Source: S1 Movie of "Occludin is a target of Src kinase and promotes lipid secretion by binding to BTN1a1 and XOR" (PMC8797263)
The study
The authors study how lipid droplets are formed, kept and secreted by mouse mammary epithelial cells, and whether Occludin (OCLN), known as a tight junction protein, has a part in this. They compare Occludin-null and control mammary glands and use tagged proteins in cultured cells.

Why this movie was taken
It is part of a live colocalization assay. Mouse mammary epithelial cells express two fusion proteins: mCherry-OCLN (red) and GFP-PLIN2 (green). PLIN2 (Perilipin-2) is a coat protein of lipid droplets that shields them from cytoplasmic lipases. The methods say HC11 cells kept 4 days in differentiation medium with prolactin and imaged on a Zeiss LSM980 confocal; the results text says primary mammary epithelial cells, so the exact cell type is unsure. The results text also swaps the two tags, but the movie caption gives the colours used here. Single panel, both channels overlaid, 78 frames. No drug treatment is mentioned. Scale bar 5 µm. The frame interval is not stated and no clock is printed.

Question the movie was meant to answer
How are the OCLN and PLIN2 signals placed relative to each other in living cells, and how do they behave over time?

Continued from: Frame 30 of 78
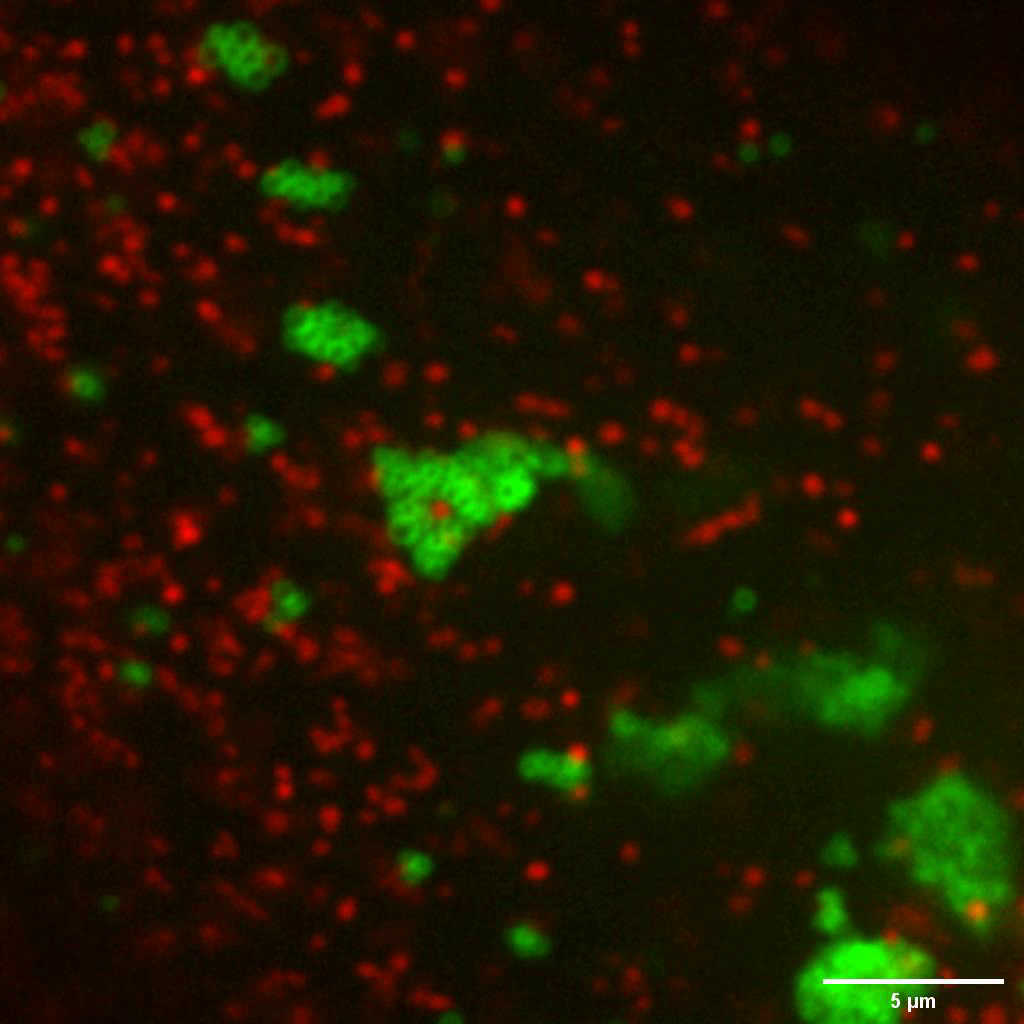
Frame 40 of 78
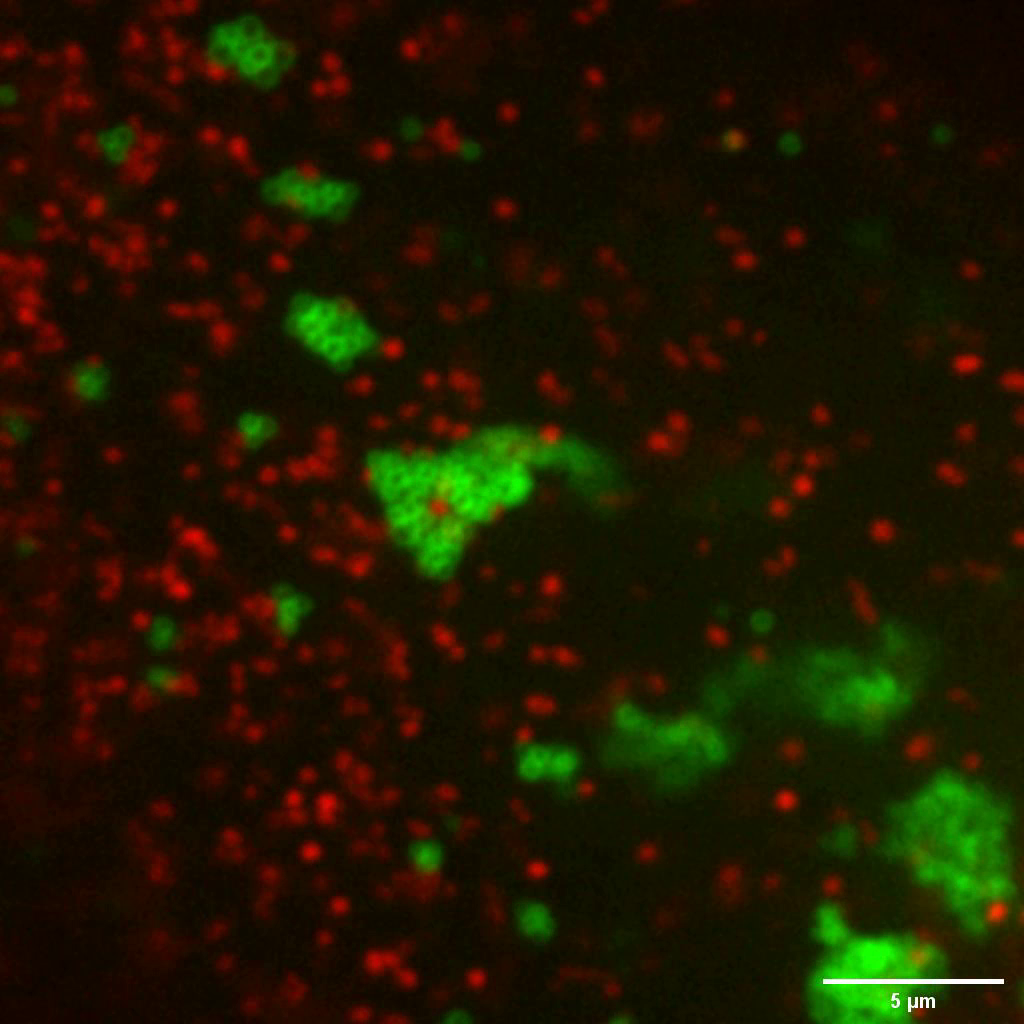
Occludin carriers keep touching small droplets and leaving them, while a few sites hold OCLN. The pair of droplets at the vesicle-rich side shows the turnover best: the lower one shifts about 0.7 µm, and mCherry-OCLN overlaps it, then appears on both, but ends largely confined to the lower droplet's edge. Near the top, two small droplets separate from about 0.9 to 1.6 µm; one gains overlapping OCLN, apparently on and off, so independent motion in crowded cytoplasm could explain the meeting. The elongated cluster below the honeycomb loses its bright upper-corner punctum within about four frames, and by the end OCLN abuts opposite ends, which weakens my favoured-docking-site idea.

In contrast, the two-lobed cluster changes shape yet keeps OCLN on its left flank throughout, still favouring local tethering, and the honeycomb keeps its internal punctum and another near the base of its tail. The two large peripheral clusters also hold OCLN across the gap between them: a bright punctum at the facing corner of the one nearer the honeycomb, and a fainter overlapping patch on the facing shoulder of the other. The honeycomb's upper lobe ends with faint, diffuse overlap, probably carriers just above or below the plane; no ring of Occludin follows the PLIN2 shells.

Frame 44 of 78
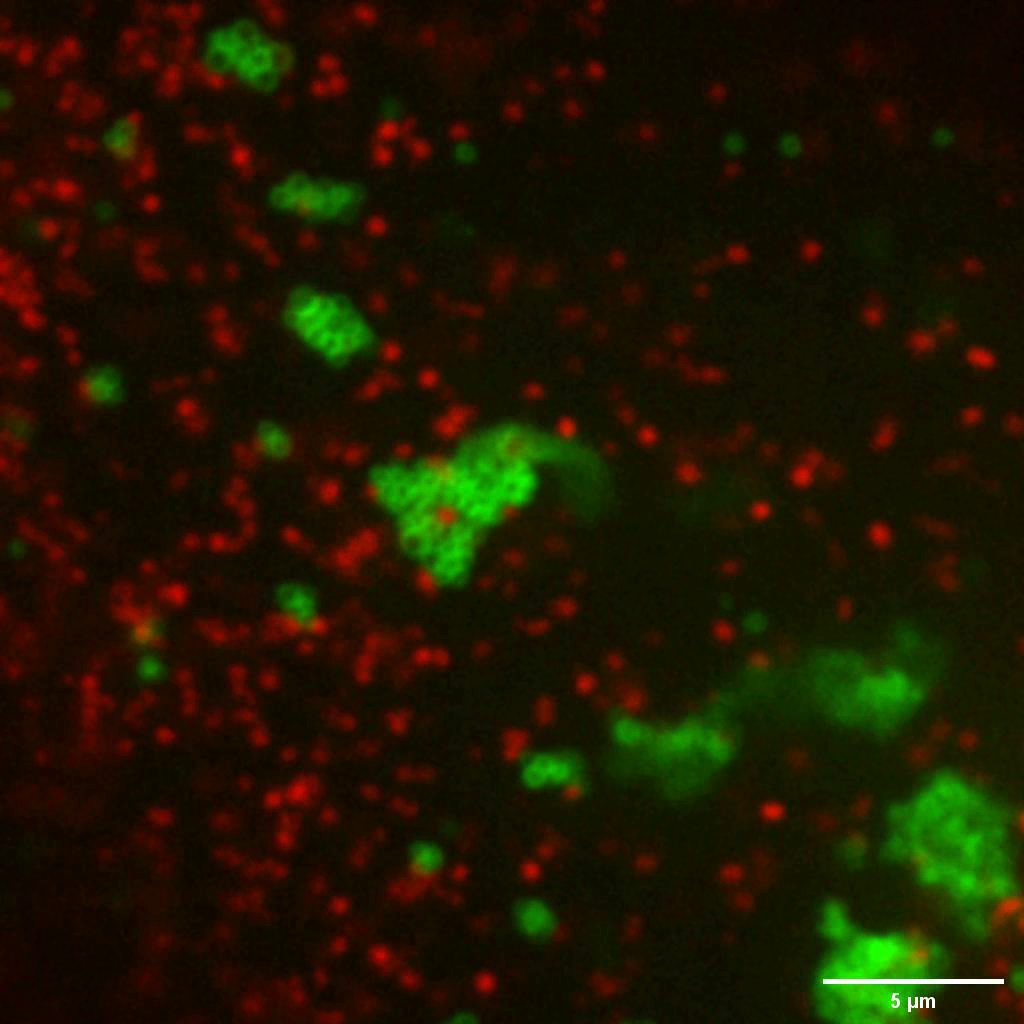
The same small droplets keep exchanging Occludin carriers, and contact can pass from one droplet to its neighbour. In the pair at the vesicle-rich side, mCherry-OCLN leaves the lower droplet's edge and from the second frame overlaps mainly the upper one, while the lower PLIN2 signal ends largely free. One vesicle moving between them or two separate encounters would look alike. Near the top, the small droplet that had gained OCLN loses it within about two frames without moving much, so that overlap left no visible lasting Occludin on its coat.

At the two-lobed cluster, OCLN shifts from the left flank to the lower edge over about three frames as the cluster changes shape. A tethered carrier could be turning with it or sliding round it, though replacement remains possible. The elongated cluster keeps OCLN at both ends, so those contacts look steadier than I suggested. The honeycomb and its internal punctum persist, still without an Occludin ring.

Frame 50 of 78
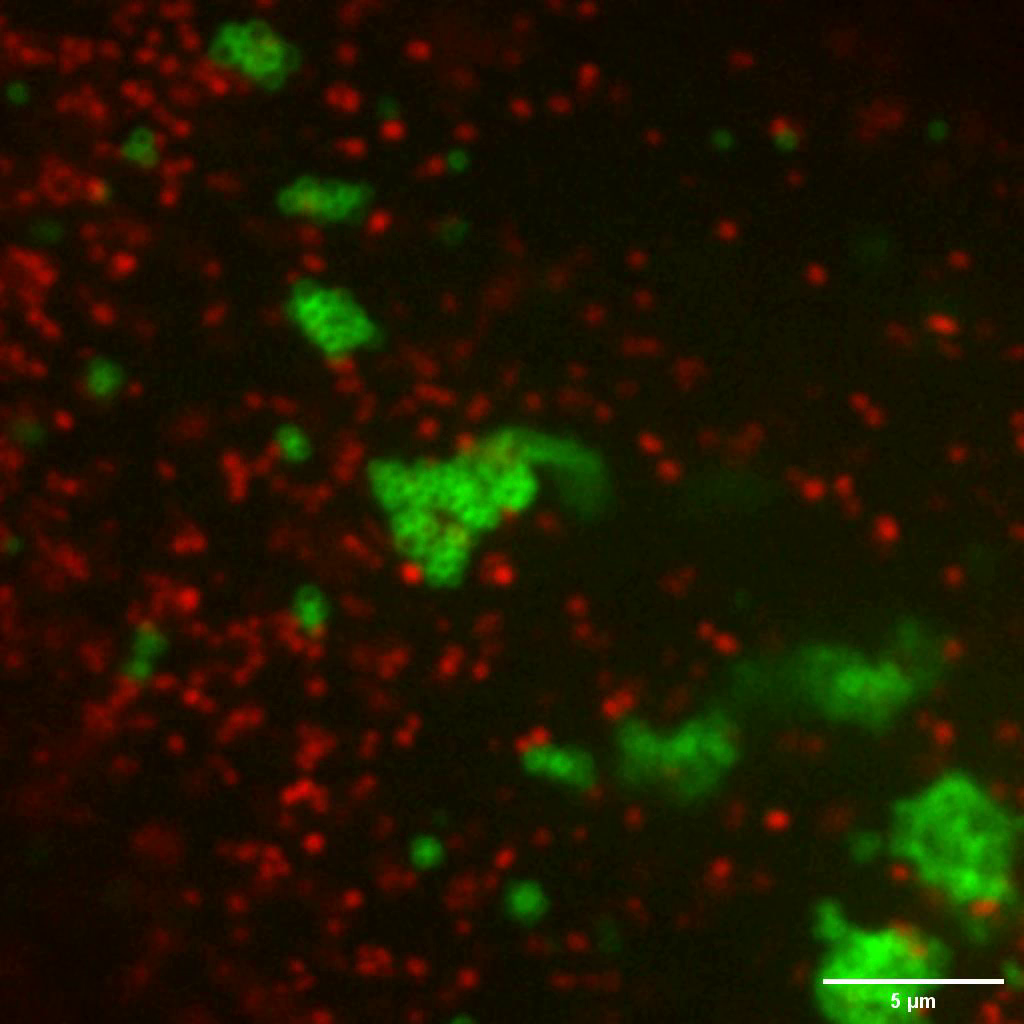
The honeycomb's long-held Occludin contact proves impermanent. The bright mCherry-OCLN punctum inside it holds for two more frames, then drops to about a third of its signal between one frame and the next, while the PLIN2 shells around it keep their packing. So abrupt a loss suggests the carrier slipped out of the focal plane or escaped; either weakens my caging idea, at least as a fixed trap. The punctum near the base of its tail goes at about the same time. OCLN on the facing edges of the two large peripheral clusters stays, so loss is again site by site.

Small droplets also shed contacts. A round droplet at the vesicle-rich side keeps OCLN on one flank for five frames and loses it only in the last, and the droplet below the elongated cluster ends bare. The vesicle-rich pair draws together until the PLIN2 shells abut, still as two lobes, and most OCLN overlap disappears from the upper one.

New encounters replace these: puncta gather below the compact cluster and reach its lower edge midway. The two-lobed cluster lengthens but retains OCLN along its lower edge, and remains a good candidate for tethering.

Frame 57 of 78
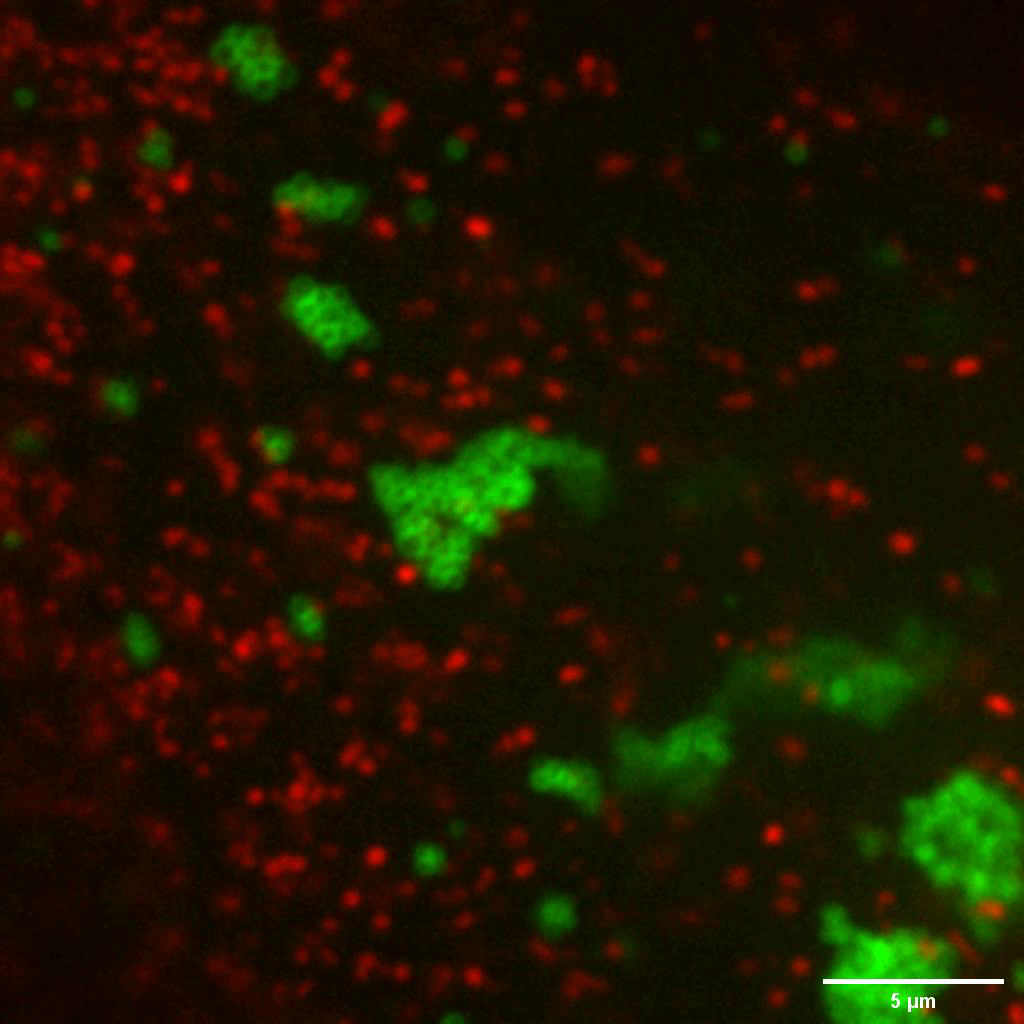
Occludin now loses its fixed position on a leading tethering candidate. At the two-lobed cluster, mCherry-OCLN leaves the lower edge, is hardly seen midway, appears at the upper-left side, and ends partly overlapping the upper right. One carrier could be rolling round the droplets, but successive vesicles fit at least as well, so I should retract my emphasis on tethering there. The facing edges of the two large peripheral clusters are steadier: each keeps an OCLN spot in every frame.

The elongated cluster below the honeycomb moves about 0.5 µm, and its upper-corner OCLN ends separated from it rather than following, so that contact was reversible too. The droplet left of the honeycomb also shifts about 0.5 µm, with OCLN repeatedly at its left side and overlapping it at the end.

The honeycomb keeps its packing and OCLN beside its lower tip, while overlap on its upper lobe fades. At the vesicle-rich side, the abutting pair becomes one compact oval, largely free of OCLN; this could be fusion, tighter packing, or rotation that hides one droplet behind the other.

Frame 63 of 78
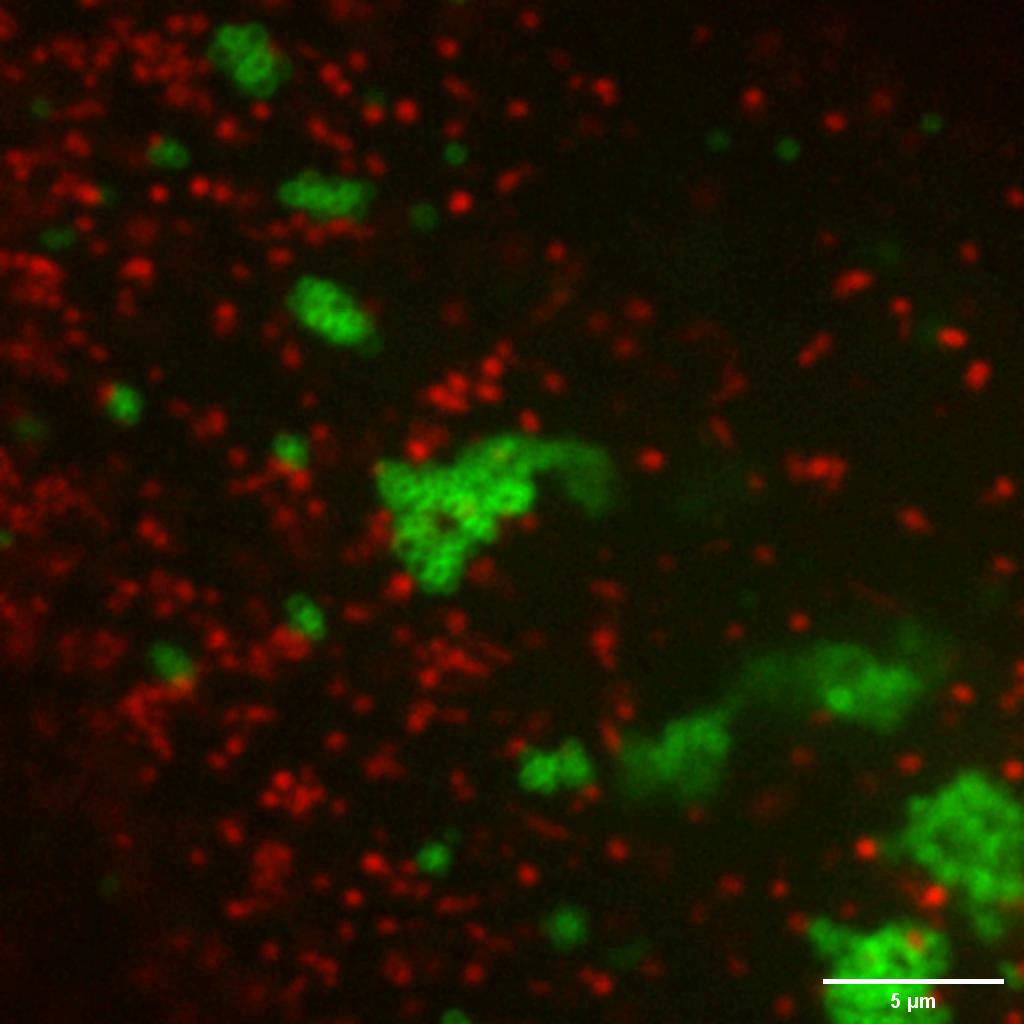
Occludin carriers keep changing partners, and droplets move into and out of contact too. The elongated cluster shows this most sharply: in one step it shifts about 0.5 µm and splays into a broader shape, bringing its upper-left corner against the mCherry-OCLN it had parted from, so moving lipid can itself remake a contact. The compact oval at the vesicle-rich side travels about 1 µm, half of it in the last step, and ends with OCLN overlapping its lower edge. It never clearly separates into two lobes again, which fits fusion or stable packing, though hidden overlap remains possible.

The droplet left of the honeycomb moves about 1 µm and partly returns. It loses its overlap, becomes diffusely overlapped for about three frames, then shows a distinct PLIN2 signal with OCLN just beneath it, as expected if a carrier passed above or below it. At the two-lobed cluster, OCLN stays on the upper right for most of the interval, but the last frame has a larger patch at the lower left, where other carriers lie close by, so replacement again fits better than one carrier rolling round.

The honeycomb keeps OCLN at its lower tip and gains it along its left flank midway. Of the two peripheral contacts, the spot on the cluster nearer the honeycomb moves off into the gap, while the one on the farther cluster stays.

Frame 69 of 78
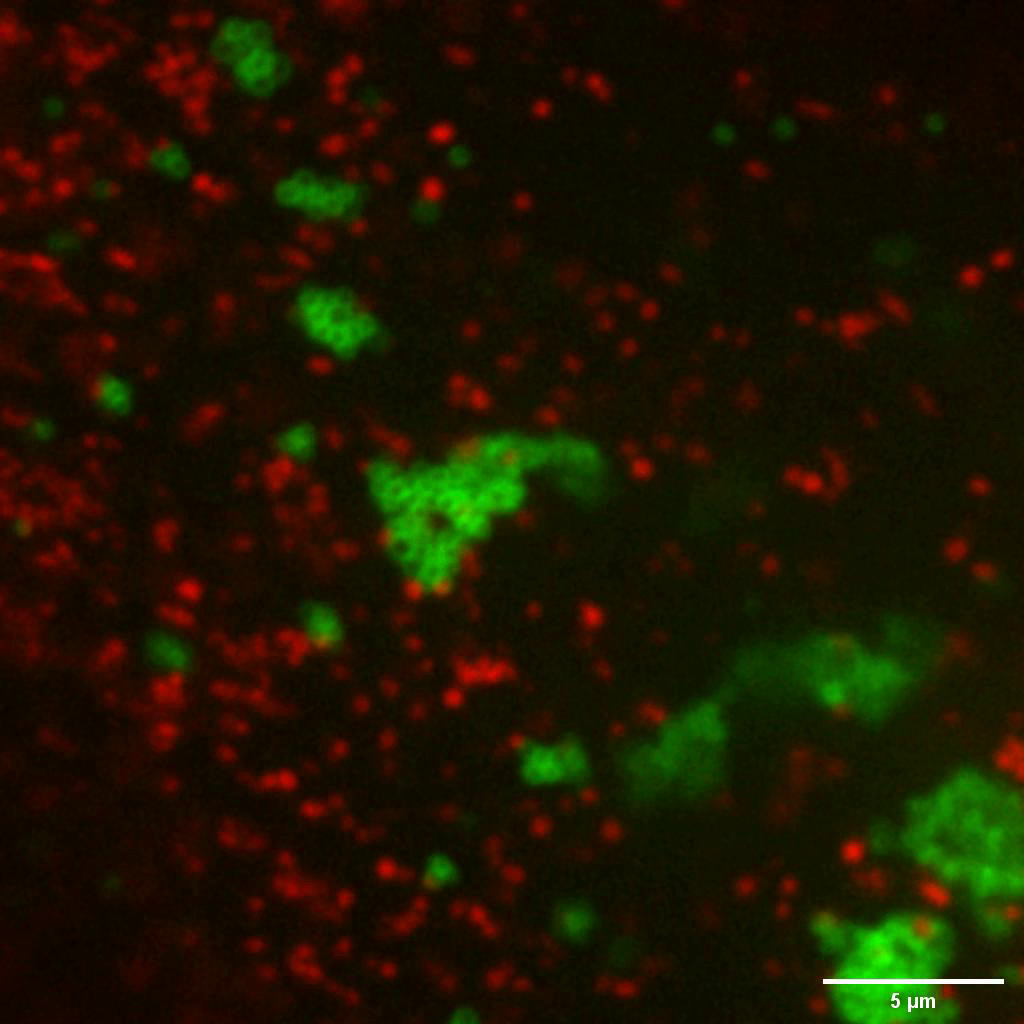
Occludin now stays longest at particular edges, on large clusters and on one small droplet. mCherry-OCLN stays at the honeycomb's lower tip throughout, ending as two abutting spots, and spots recur along its left flank. It also holds the upper-left corner of the elongated cluster below, so a contact that had broken is stable once remade. The shoulder of the farther peripheral cluster keeps its spot, and the round droplet at the vesicle-rich side carries OCLN on its upper-left flank in every frame, although it had shed an earlier contact there. Such repeated use revives the idea of favoured docking sites, though crowding could also do this, especially beside the dense carriers at that side.

Other small droplets still shed theirs. The compact oval keeps its overlap for about three frames, then its PLIN2 signal clears, with OCLN only abutting it at the end. The droplet left of the honeycomb mostly separates from the carriers beneath it. The two-lobed cluster stays beside a row of carriers, then jumps about 0.5 µm in the last frame and ends with OCLN overlapping its lower edge; tethering or displacement into neighbouring carriers would look alike. PLIN2 coats still gain no Occludin ring.

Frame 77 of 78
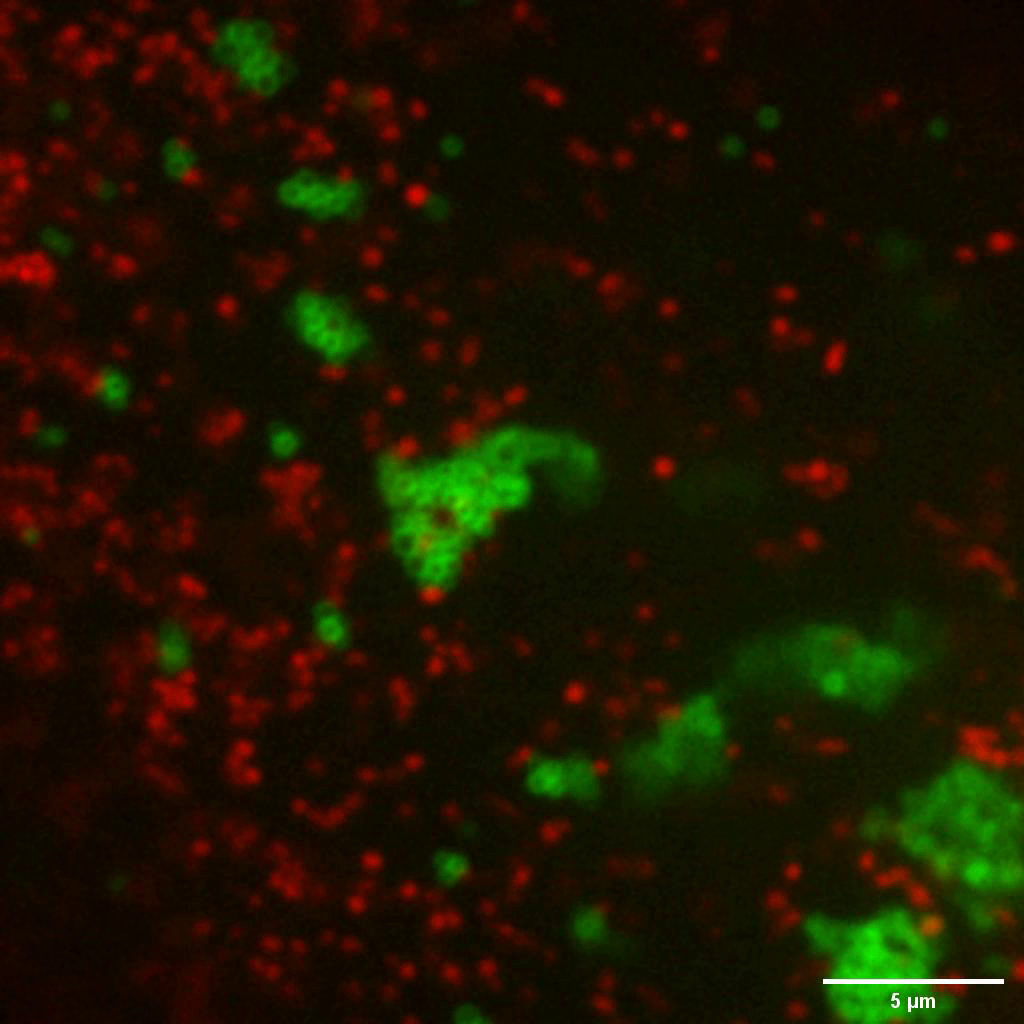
Occludin carriers keep returning to a few droplet edges, although individual partners change. At the honeycomb's lower tip, two mCherry-OCLN spots give way to one bright punctum, which separates slightly, then meets and partly overlaps the tip again. The round droplet at the vesicle-rich side does the same: it loses its flank punctum for a single frame midway and has one there again in the next. Both look more like repeated reoccupation than permanent attachment. The cavity inside the honeycomb shows only brief, faint OCLN flickers, so its lost punctum is not replaced, while puncta line the cluster's upper edge by the end.

The elongated cluster shifts about 0.4 µm with OCLN at its upper-left corner moving similarly, while signal recurs at its opposite end. That supports local tethering there, though replacement remains possible. The shoulder of the farther peripheral cluster keeps its spot in every frame. The two-lobed cluster instead turns and sheds most of its overlap, and the droplet left of the honeycomb touches the carriers below, then pulls away in the last frame.

PLIN2 shells still show no Occludin ring, so these frames favour reversible vesicle–droplet contact over visible transfer onto the coat.

